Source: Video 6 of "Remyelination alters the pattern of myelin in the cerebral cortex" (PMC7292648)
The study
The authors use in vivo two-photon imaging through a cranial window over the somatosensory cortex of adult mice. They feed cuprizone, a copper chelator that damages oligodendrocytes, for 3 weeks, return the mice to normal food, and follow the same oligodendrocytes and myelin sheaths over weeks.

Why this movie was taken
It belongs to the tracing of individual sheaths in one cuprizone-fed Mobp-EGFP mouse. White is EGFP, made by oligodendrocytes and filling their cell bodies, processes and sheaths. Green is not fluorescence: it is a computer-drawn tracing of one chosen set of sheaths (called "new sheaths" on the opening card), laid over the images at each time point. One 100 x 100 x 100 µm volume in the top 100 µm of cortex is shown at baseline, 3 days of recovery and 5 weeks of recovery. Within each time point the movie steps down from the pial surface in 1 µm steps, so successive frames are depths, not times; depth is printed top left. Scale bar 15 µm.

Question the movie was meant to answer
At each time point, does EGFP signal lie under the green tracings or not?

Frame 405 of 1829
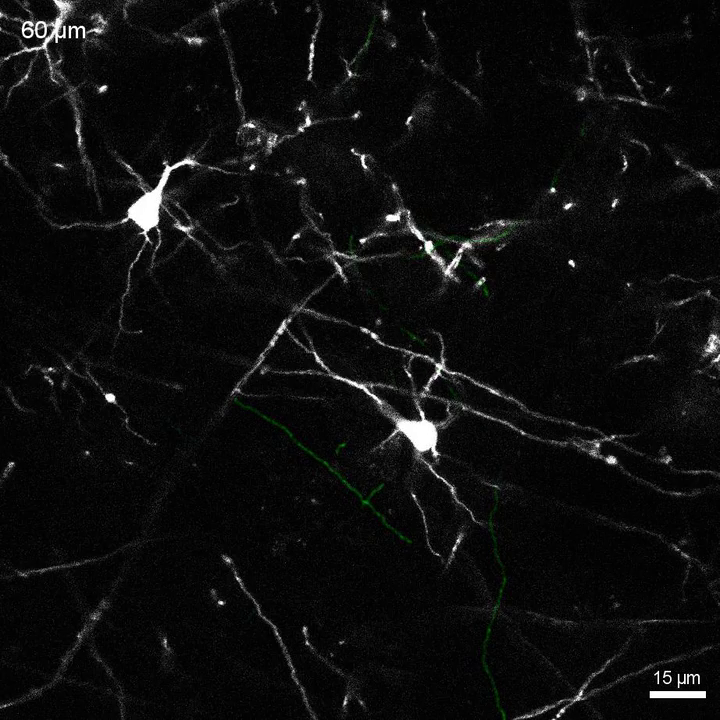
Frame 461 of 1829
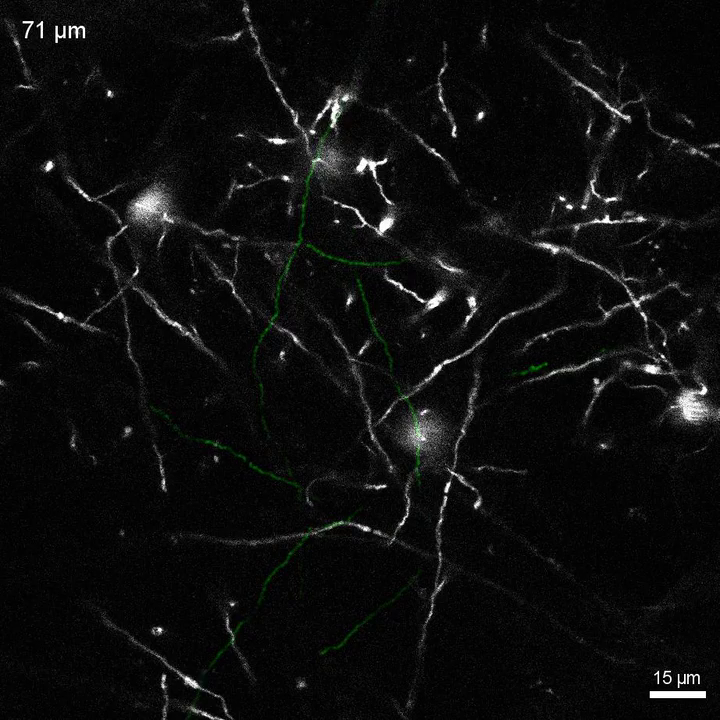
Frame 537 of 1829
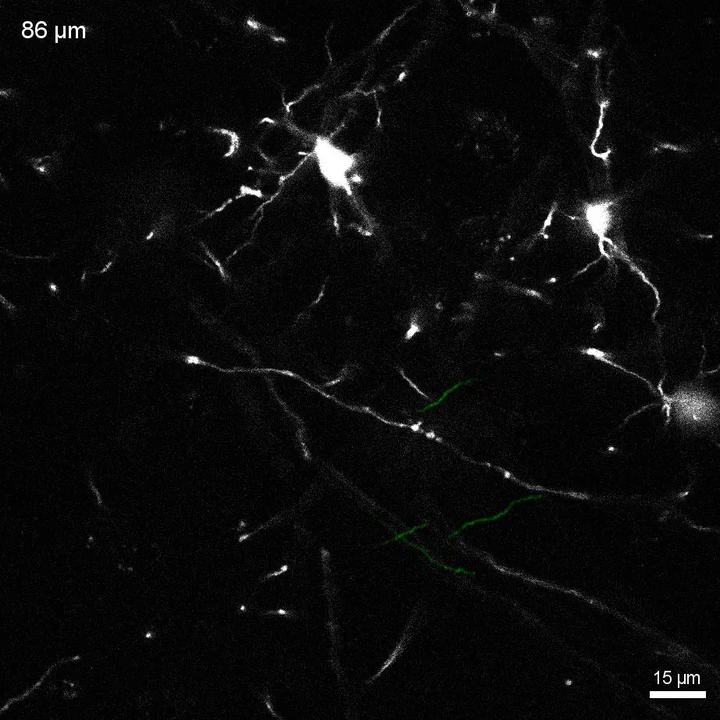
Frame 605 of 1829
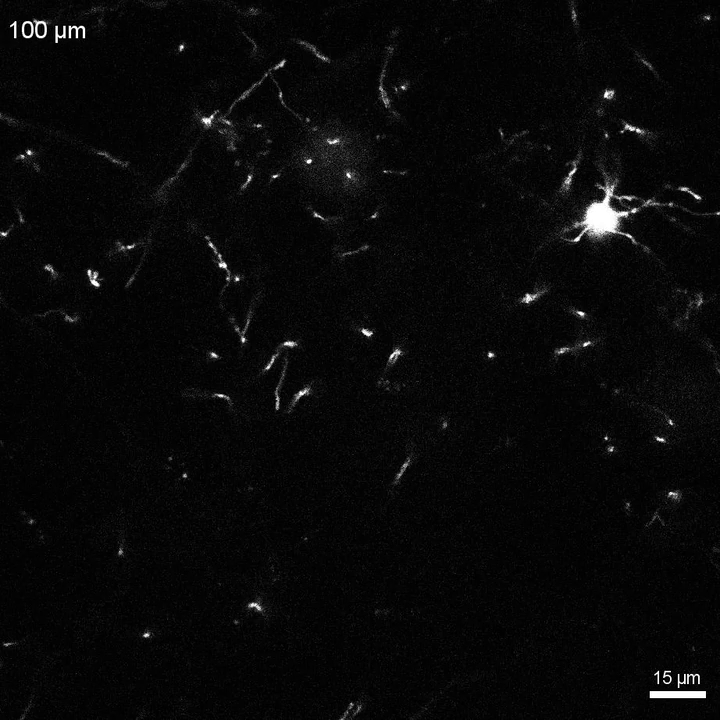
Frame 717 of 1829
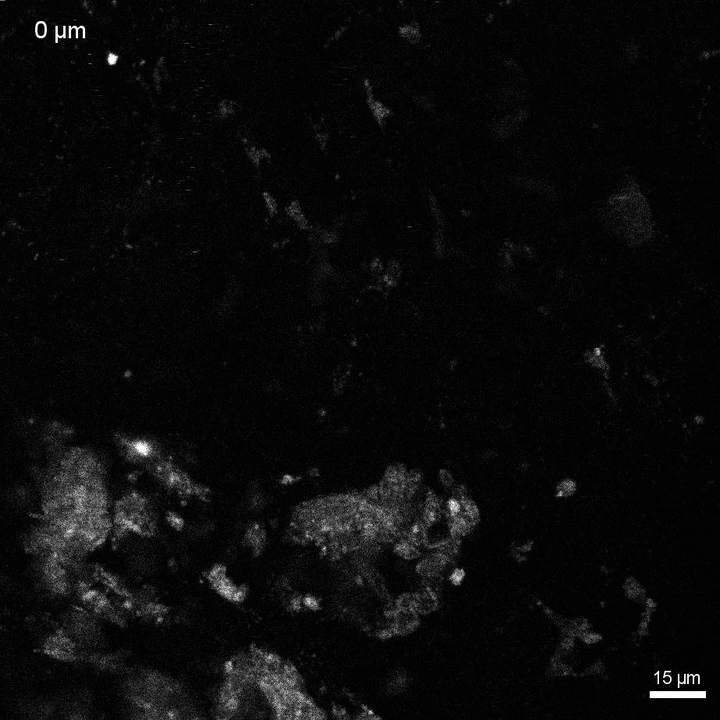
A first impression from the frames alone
A central oligodendrocyte loses nearly all its processes by 3 days of recovery but bears processes at the same spot at 5 weeks. Seen: a soma with a full arbor at baseline (frame 405), a small smooth body with at most a stump at the same lateral position and depth at 3 days (frame 1025), and a soma with processes there at 5 weeks (frames 1588-1639). The nearest alternative is a new cell settling in exactly this spot, yet none of the other newly appeared cells sits on an old soma position. Other work shows that oligodendrocytes can outlive loss of their sheaths, but usually regenerate myelin poorly. Inference: this may be a survivor that stripped back to its soma and regrew. Its body also stays smaller than at baseline.

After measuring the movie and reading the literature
A stripped-down myelin-making cell that probably survived injury
One of seven myelin-making cells in a small block of mouse cortex was shrunken and nearly stripped three days after a toxic diet ended, and five weeks later a cell that is probably the same one, still about half its original size in the image, stood at that spot with a reduced set of branches.

In this one volume, 1 of 7 baseline oligodendrocytes has a soma at its old place at 5 weeks. It has a full arbor before cuprizone, a smooth body with a bright upper-left stump at 3 days of recovery, and several branches at 5 weeks. That observation holds. The identity of the cell is inferred: no intermediate session and no lineage label are available.

Position is the strongest evidence. The soma is 0.3 µm from its baseline place at 3 days and 2.9 µm at 5 weeks, while the other 4 five-week somas lie 33-61 µm from any old soma. Size agrees: the body's largest section is 974 px at baseline, then 436 and 467, against 817-1139 for the 4 new cells. An upper-left branch is bright in all three sessions. The surrounding pattern resembles baseline (0.46 at 3 days, 0.39 at 5 weeks) more than around 4 lost cells.

Several measurements pull the other way. One lost cell still reaches 0.34 and 0.25, so sheaths of other cells contribute. Branch directions match more often than rotated copies, for example 6 of 10 against 33% at 5 weeks, but 0 of 8 such comparisons reaches 5%. A stricter tracing of soma-connected branches returned nothing. Nor does a bare body foretell survival: of 2 bodies near old positions at 3 days, the other was gone at 5 weeks, and the paper shows another dying late. I therefore put the same-cell reading at 0.8.

The proposed stripping and regrowth is only partly supported. Faint EGFP stayed on parts of the old arbor at 3 days (12.8 against 94.2), and several branches never returned. The upward and right-hand branches dim and brighten again, which may be regrowth or refilling. Whether the cell feeds sheaths at 5 weeks was not shown, and the test on "replaced" sheaths was inconclusive.

The source paper reports the general matter: a small fraction of baseline cells persists, stable cells are marked, 11 stable sheaths are counted in this region, and survivors are said to add little new myelin. In the passages and figures read, it does not describe this cell. The paper closest by title, on surviving oligodendrocytes in remyelination, could not be opened. What remains is a single example of partial branch loss with lasting shrinkage: a new case of a known kind.

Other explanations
1. New cell in the old spot (about 0.17). For: of the 2 bodies near old positions at 3 days, the left one was gone at 5 weeks; Figure 1 supplement 1B shows a bare soma that later vanishes; branch directions are not significant. Against: position, small body, upper-left branch. Rough inference: a randomly placed soma has about 2 in 10,000 chance of lying within 3 µm of one of seven old somas, about 1 in 1,000 for five cells; this assumes random placement.
2. Misregistration or repeated frames (about 0.02). Against: different surrounding cells, landmarks aligned within about 3 µm.
3. EGFP dimming rather than branch loss, within the survivor reading. For: faint signal on old tracks at 3 days. Against as a full account: branches still missing at 5 weeks.
4. Overlap from other cells' persistent or replaced sheaths. Contributes, as the 0.34 and 0.25 around a lost cell show; it does not explain the upper-left branch that joins the soma.

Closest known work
Nearest paper opened: PMC7292648 (source, in part). Same: oligodendrocytes surviving cuprizone in this preparation, and stable sheaths in this very region. Left as new: one probable survivor seen near-stripped and half-sized at 3 days, and still half-sized with a reduced arbor at 5 weeks.
PMC11335270 (opened in part): labelled mature cells survive cuprizone, with or without internodes; fixed tissue, not one cell followed.
PMC8346564 (opened in part): cites 15.6% of layer I sheaths surviving.
PMC3676349 (abstract opening only): retraction and regrowth of processes with an intact soma, in culture.
PMC7329620 (Bacmeister 2020, remyelination via new and surviving oligodendrocytes): tried, not in the open collection; by title the closest, and it may already contain this. Mezydlo 2023 and PMC7612594 (Neely 2022), both on survivors: titles only, not opened.

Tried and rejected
Soma-connected branch tracing with rotated, lost-cell and new-cell controls: returned no output, so it supports nothing.
Video 6 to Video 1 matching for intermediate sessions: no convincing match; the 3-day projection included a title frame. Video 4 could not be tied to this cell.
Whether sheaths classed "replaced" in Video 7 kept EGFP at 3 days: detected tracings were fragmentary; 1 of 5 near and 1 of 26 far fragments stood above shifted background, no conclusion.
Branch-direction matching as proof of identity: not significant in 0 of 8 comparisons passing 5%. First run printed no numbers.

